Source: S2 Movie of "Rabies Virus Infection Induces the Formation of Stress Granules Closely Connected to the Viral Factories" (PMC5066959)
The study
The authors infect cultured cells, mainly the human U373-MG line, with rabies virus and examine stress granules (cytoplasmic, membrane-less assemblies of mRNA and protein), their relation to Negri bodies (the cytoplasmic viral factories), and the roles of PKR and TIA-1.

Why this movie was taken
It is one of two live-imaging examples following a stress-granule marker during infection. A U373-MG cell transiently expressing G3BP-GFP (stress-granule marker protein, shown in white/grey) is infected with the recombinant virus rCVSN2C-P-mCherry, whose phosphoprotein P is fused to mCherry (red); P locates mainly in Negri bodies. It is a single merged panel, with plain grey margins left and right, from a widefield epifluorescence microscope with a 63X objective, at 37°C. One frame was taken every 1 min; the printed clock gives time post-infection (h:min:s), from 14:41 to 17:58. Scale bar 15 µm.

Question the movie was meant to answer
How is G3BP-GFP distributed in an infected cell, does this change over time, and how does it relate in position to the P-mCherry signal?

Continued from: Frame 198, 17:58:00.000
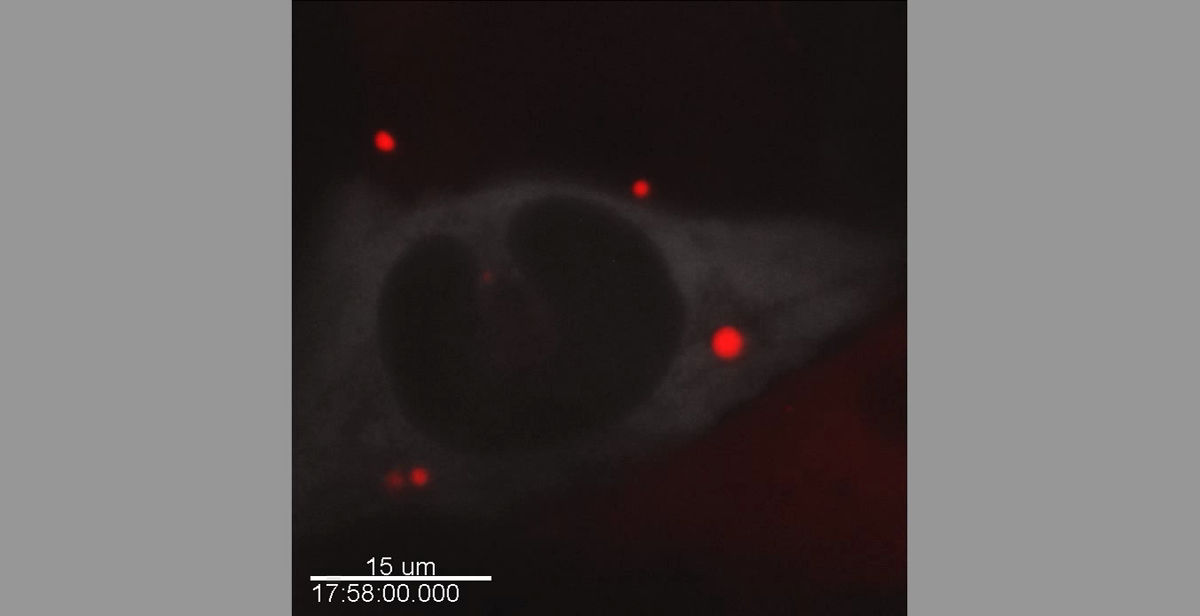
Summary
In this infected cell, G3BP moves reversibly between a soluble cytoplasmic pool and stress granules, while Negri bodies persist as separate compartments. G3BP-GFP is diffuse at 14:41, then condenses in three rounds: 14:47 to about 15:00, about 15:15 to 15:23, and 15:32 to about 16:50. The third is the longest and most extensive. Its granules gather, partly fuse, stretch and divide; the smaller ones start losing G3BP around 16:30, and the largest mass loosens and dissolves last. G3BP then stays soluble until 17:58, apart from weak mottling around 17:51 that never becomes granular.

In other work, PKR senses viral RNA and phosphorylates eIF2α; translation stalls and G3BP condenses with the released mRNA. Dephosphorylation through GADD34–PP1 restores translation and dissolves granules, and in hepatitis C virus infection the two alternate (reviewed in PMC4996823). Recurrent activation opposed by this feedback probably explains the rounds here, but the movie measures neither translation nor phosphorylation. The large Negri body outlasts every round, so its persistence does not require visible granules.

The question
The movie answers clearly for this cell's distribution and its change over time: G3BP-GFP is diffuse at 14:41, granular by 14:48, diffuse at 15:01, granular at 15:15–15:17, diffuse by 15:23, granular from 15:32 and diffuse again from about 16:50 to 17:58.

It answers partly for position. Granules often lie beside Negri bodies, and one curves around the large factory at 15:59, yet P and G3BP form distinct bodies. Many granules lie far from any visible factory, and by 16:32 a gap separates the large pair. This supports reversible contact without visible mixing, but widefield images cannot exclude stacking in depth or weak mixing.

One cell without an uninfected control cannot show that infection causes the cycling. In the companion movie, one infected cell keeps its granules for nearly 7 h after they form at about 14:42, while an adjacent reporter-positive cell that also contains P bodies shows no evident granules in the views checked. Infection alone therefore does not dictate the pattern.

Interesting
1. The large Negri body widens from about 1.6 to 2.3 µm between 14:41 and 17:58, roughly tripling its volume if spherical. Growth is uneven: most of the early gain comes before 16:00, a plateau near 1.85 µm follows, and a second rise comes after 17:48, when a neighbour's factory keeps constant brightness. Viral material may accumulate despite intermittent host arrest. Confidence in growth is moderate, because focus and near-saturated display affect width. Calibrated z-stacks with nascent viral RNA and protein labelling would test it.

2. Assembly leads around the large Negri body in all three rounds and lags near a small factory across the cell, by about 3 min in the second. Local viral RNA could lower the threshold, or this region may simply differ. The order is well supported, its cause uncertain. Imaging viral RNA, PKR activity and translation together, and comparing arsenite-treated uninfected cells, would help separate these.

3. Granules stay lobed for minutes, whereas two small factories, probably a neighbour's, become one round body between 17:47 and 17:48, and the large factory recovers from brief oval shapes. Negri bodies may therefore be less viscous or have higher surface tension than granules, and differ in composition. Confidence in the shape difference is high, in its mechanism low. Photobleaching recovery of both markers, fusion timing and microtubule disruption would test this.

